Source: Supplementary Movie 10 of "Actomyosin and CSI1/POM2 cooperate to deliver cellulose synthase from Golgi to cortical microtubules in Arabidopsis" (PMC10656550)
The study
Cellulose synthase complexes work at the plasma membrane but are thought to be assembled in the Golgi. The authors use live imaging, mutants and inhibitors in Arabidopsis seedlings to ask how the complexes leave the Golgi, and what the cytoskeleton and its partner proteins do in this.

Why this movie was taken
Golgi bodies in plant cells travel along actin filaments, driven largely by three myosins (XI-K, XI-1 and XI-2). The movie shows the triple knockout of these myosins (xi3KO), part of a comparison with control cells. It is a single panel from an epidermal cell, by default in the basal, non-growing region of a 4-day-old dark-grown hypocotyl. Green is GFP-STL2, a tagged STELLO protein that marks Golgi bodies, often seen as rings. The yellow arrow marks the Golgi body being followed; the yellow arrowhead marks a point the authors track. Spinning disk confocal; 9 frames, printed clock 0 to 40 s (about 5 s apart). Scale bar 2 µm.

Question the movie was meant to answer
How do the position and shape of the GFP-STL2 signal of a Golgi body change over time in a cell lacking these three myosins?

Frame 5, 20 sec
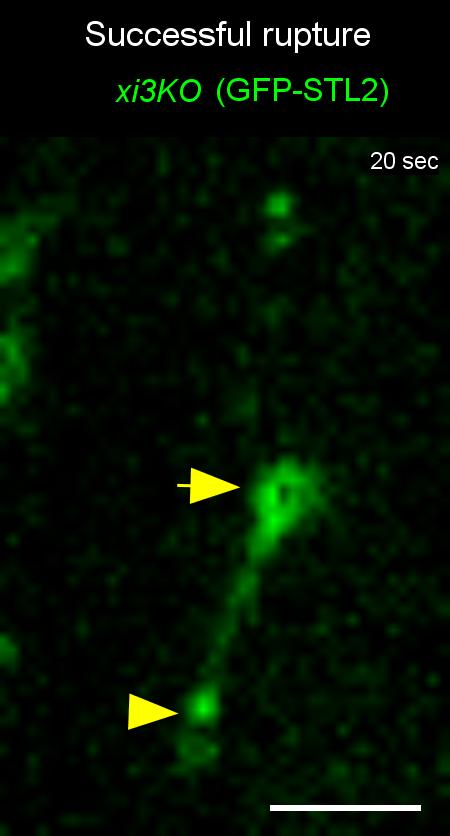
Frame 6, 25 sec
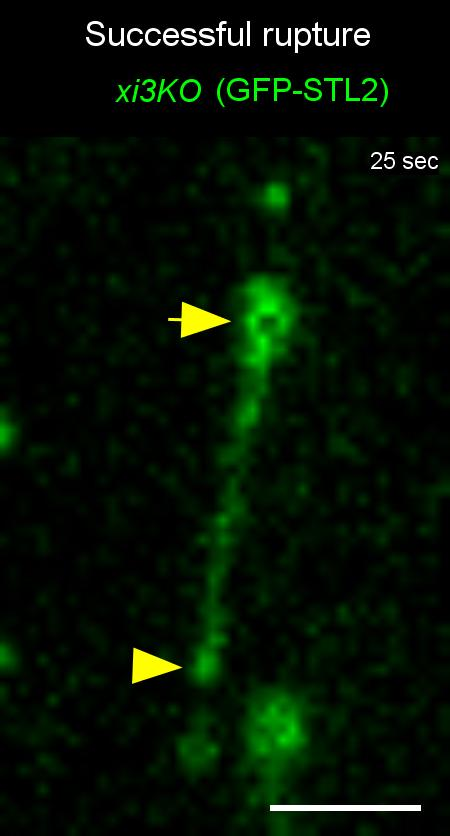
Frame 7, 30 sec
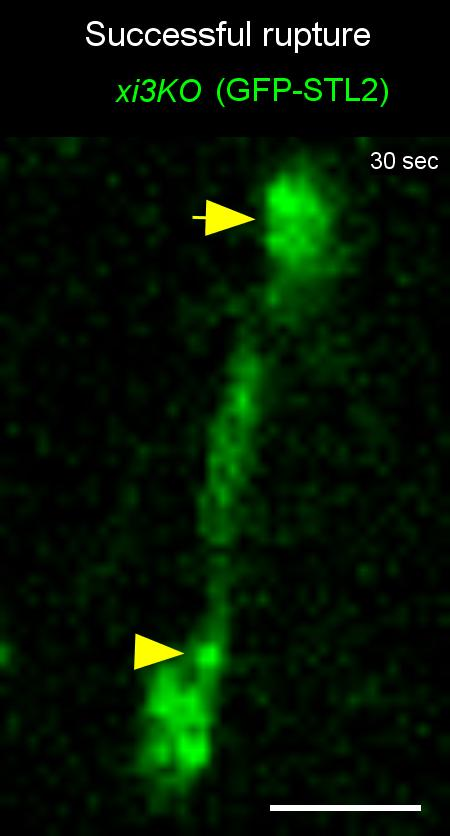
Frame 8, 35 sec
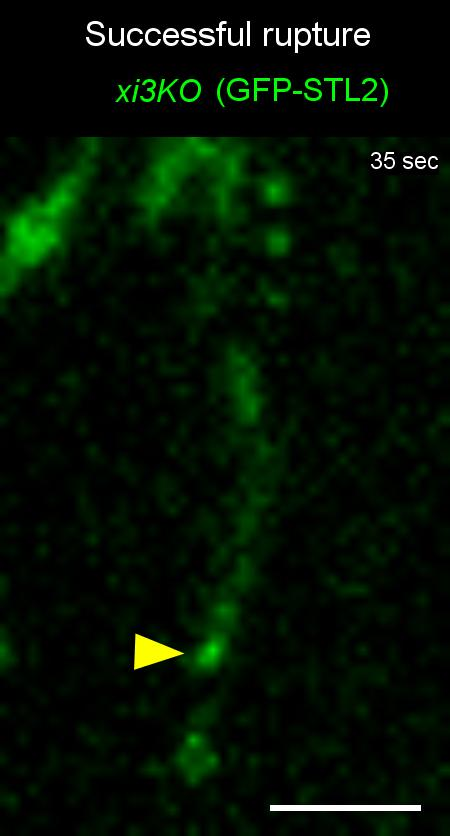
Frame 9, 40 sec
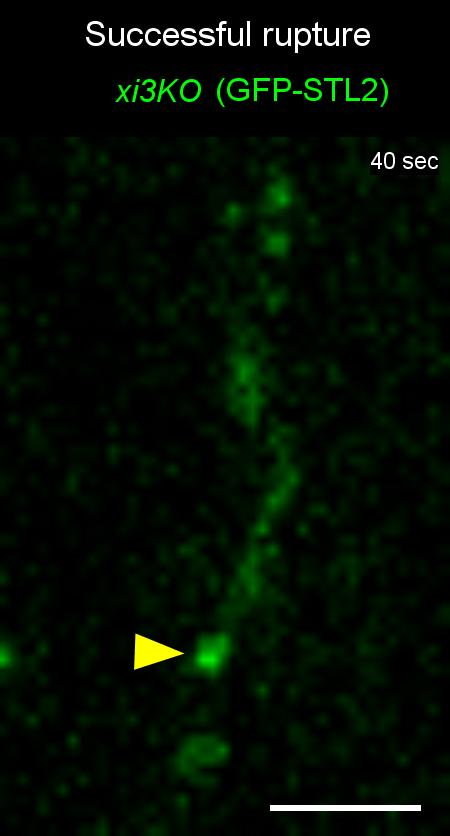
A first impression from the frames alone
The torn end of the tether stays put while its middle bows, as if the tether is held at both ends. Seen: at 35 and 40 s the body-side end of the tether stays within a few tenths of a µm of the thinned neck at 30 s, and the tracked spot is fixed. The middle moves sideways by about 0.5 µm and then further. The traced length stays roughly 4 µm, so the strand looks slack rather than shrunken. Established: a membrane tube held at one end usually recoils toward that end, or its free end swings most in flow. Inference: the body-side end may have acquired its own hold (microtubule, ER contact, plasma membrane, or the stationary puncta just ahead). Rupture would then release a membrane segment pinned at two points, which may decide where membrane is deposited. The notes treated bowing as loss of tension but did not consider why the free end moves least.

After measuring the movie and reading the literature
Snapped Golgi thread keeps its far piece still
In the one event filmed, a long membrane thread left by a departing Golgi body kept its far piece nearly still for the two remaining frames (5 s apart) while the part nearer the anchor pivoted sideways; whether anything holds the far piece is untested.

What could not be tested comes first. No movie here has a second xi3KO rupture, a z-stack, or a microtubule, CSI1 or ER channel for this event, so nothing shows that the far end of the thread is held. The finding rests on one event and two frames after rupture.

What is seen. When the Golgi body leaves after 30 s, a thread more than 4 µm long remains, well above empty-region controls. The tail spot is fixed. The upper piece stays within about 0.13 µm sideways from 30 to 40 s, while mid-strand moves 0.47 and then 0.33 µm. So motion is least at the two ends.

What needs correcting. The lower strand stays nearly straight and pivots about the tail spot, meeting the upper piece at a kink. At 40 s the kink is the weakest link, although at 35 s it is not. The thread may therefore be two fragments, the lower one held at one end with its free end swinging most. Nor is absence of recoil shown from the moment of tearing: at 30 s the strand runs on to the Golgi body, so roughly 0.7-1.1 µm of retraction by 35 s is possible. Only from 35 to 40 s is there no clear recoil.

One measurement favours a second hold. A faint stationary punctum lies beside the kink before the Golgi body arrives. It stands out in the four-frame average but only narrowly in single frames, lies in line with similar puncta, and later merges with strand signal. Chance overlap was not tested.

Other movies. None of the 5 opened shows this. Of 4 ruptures with myosins intact, 3 end in a spot, one of them through a shortening stub. Movie 6 keeps a stub of 1.6-2.0 µm for 10 s, so a remnant that does not collapse is not peculiar to this mutant.

Source paper. It models one anchored end and draws a lone spot at 40 s. Its 40 s photograph does not match the movie's frame. No text, supplement or review passage read describes the remnant; the Supplementary Fig. 5 images were not viewed. The nearest mechanism opened is local ER contact along stromules.

Verdict: the still far piece and moving middle are real in this event; pinning at two points is one of two nearly equal readings.

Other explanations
R1 (about 35%): two fragments. The tether broke near y=430; the lower strand is held at one end and its free end swings most; the upper 0.9 µm is a separate nearly still piece. FOR: straight lower strand, weak link at 40 s, beaded breaking tail in Movie 6. AGAINST: continuous at 35 s although already kinked, when the kink was not the weakest point.
R2 (about 18%): the upper end is the focal limit of a strand continuing upward. FOR: one plane; patches above the end at 35 s reach 44 (null max 33). AGAINST: they fall to background between, which does not exclude an out-of-focus link.
R3 (about 7%): the 35-40 s strand was drawn or pushed by the second Golgi body lying on the tail end at 30 s and gone by 35 s. FOR: its overlap and timing. AGAINST: tail spot unchanged; upper piece overlies the earlier tether.
Drift, repeated frames and display scaling do not explain it.

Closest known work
Nearest event: PMC10656550 (source, opened): Golgi tail anchored at one end and ruptured. Left as new: one long remnant whose far piece stays still while the lower strand pivots.
Nearest mechanism: PMC10726010 (opened): ER contacts part-way along plastid stromules shape one region while the tip stays extended, and a stromule retracts when contact breaks. Differs: plastid, still attached to its body.
PMC5853478 (opened): Golgi bodies pulled off ER tubules by optical trap; differs: ER side, no stranded Golgi thread.
PMC5576516 (opened): friction-driven scission; no two-point remnant in the passages read.
PMC4033215 (not opened, abstract only): persistent and retracting ER tubules.

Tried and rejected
Drift: reference puncta and tail spot stable. Noise: path and empty-region controls. Smooth bow: two-piece lines fit better. Upper piece wholly pre-existing: rejected, 16-24 before vs 61-63 after. Link to puncta or bodies above: none clear, not excluded out of focus. Ridge tracing jumped above y=340 and near the second Golgi body; those parts not used. Not done: chance that a punctum lies on the track; pixel match of Fig. 3a to the movie. Corrected from my first draft: Movie 6's stub does not steadily shorten, and absence of recoil holds only for 35-40 s.

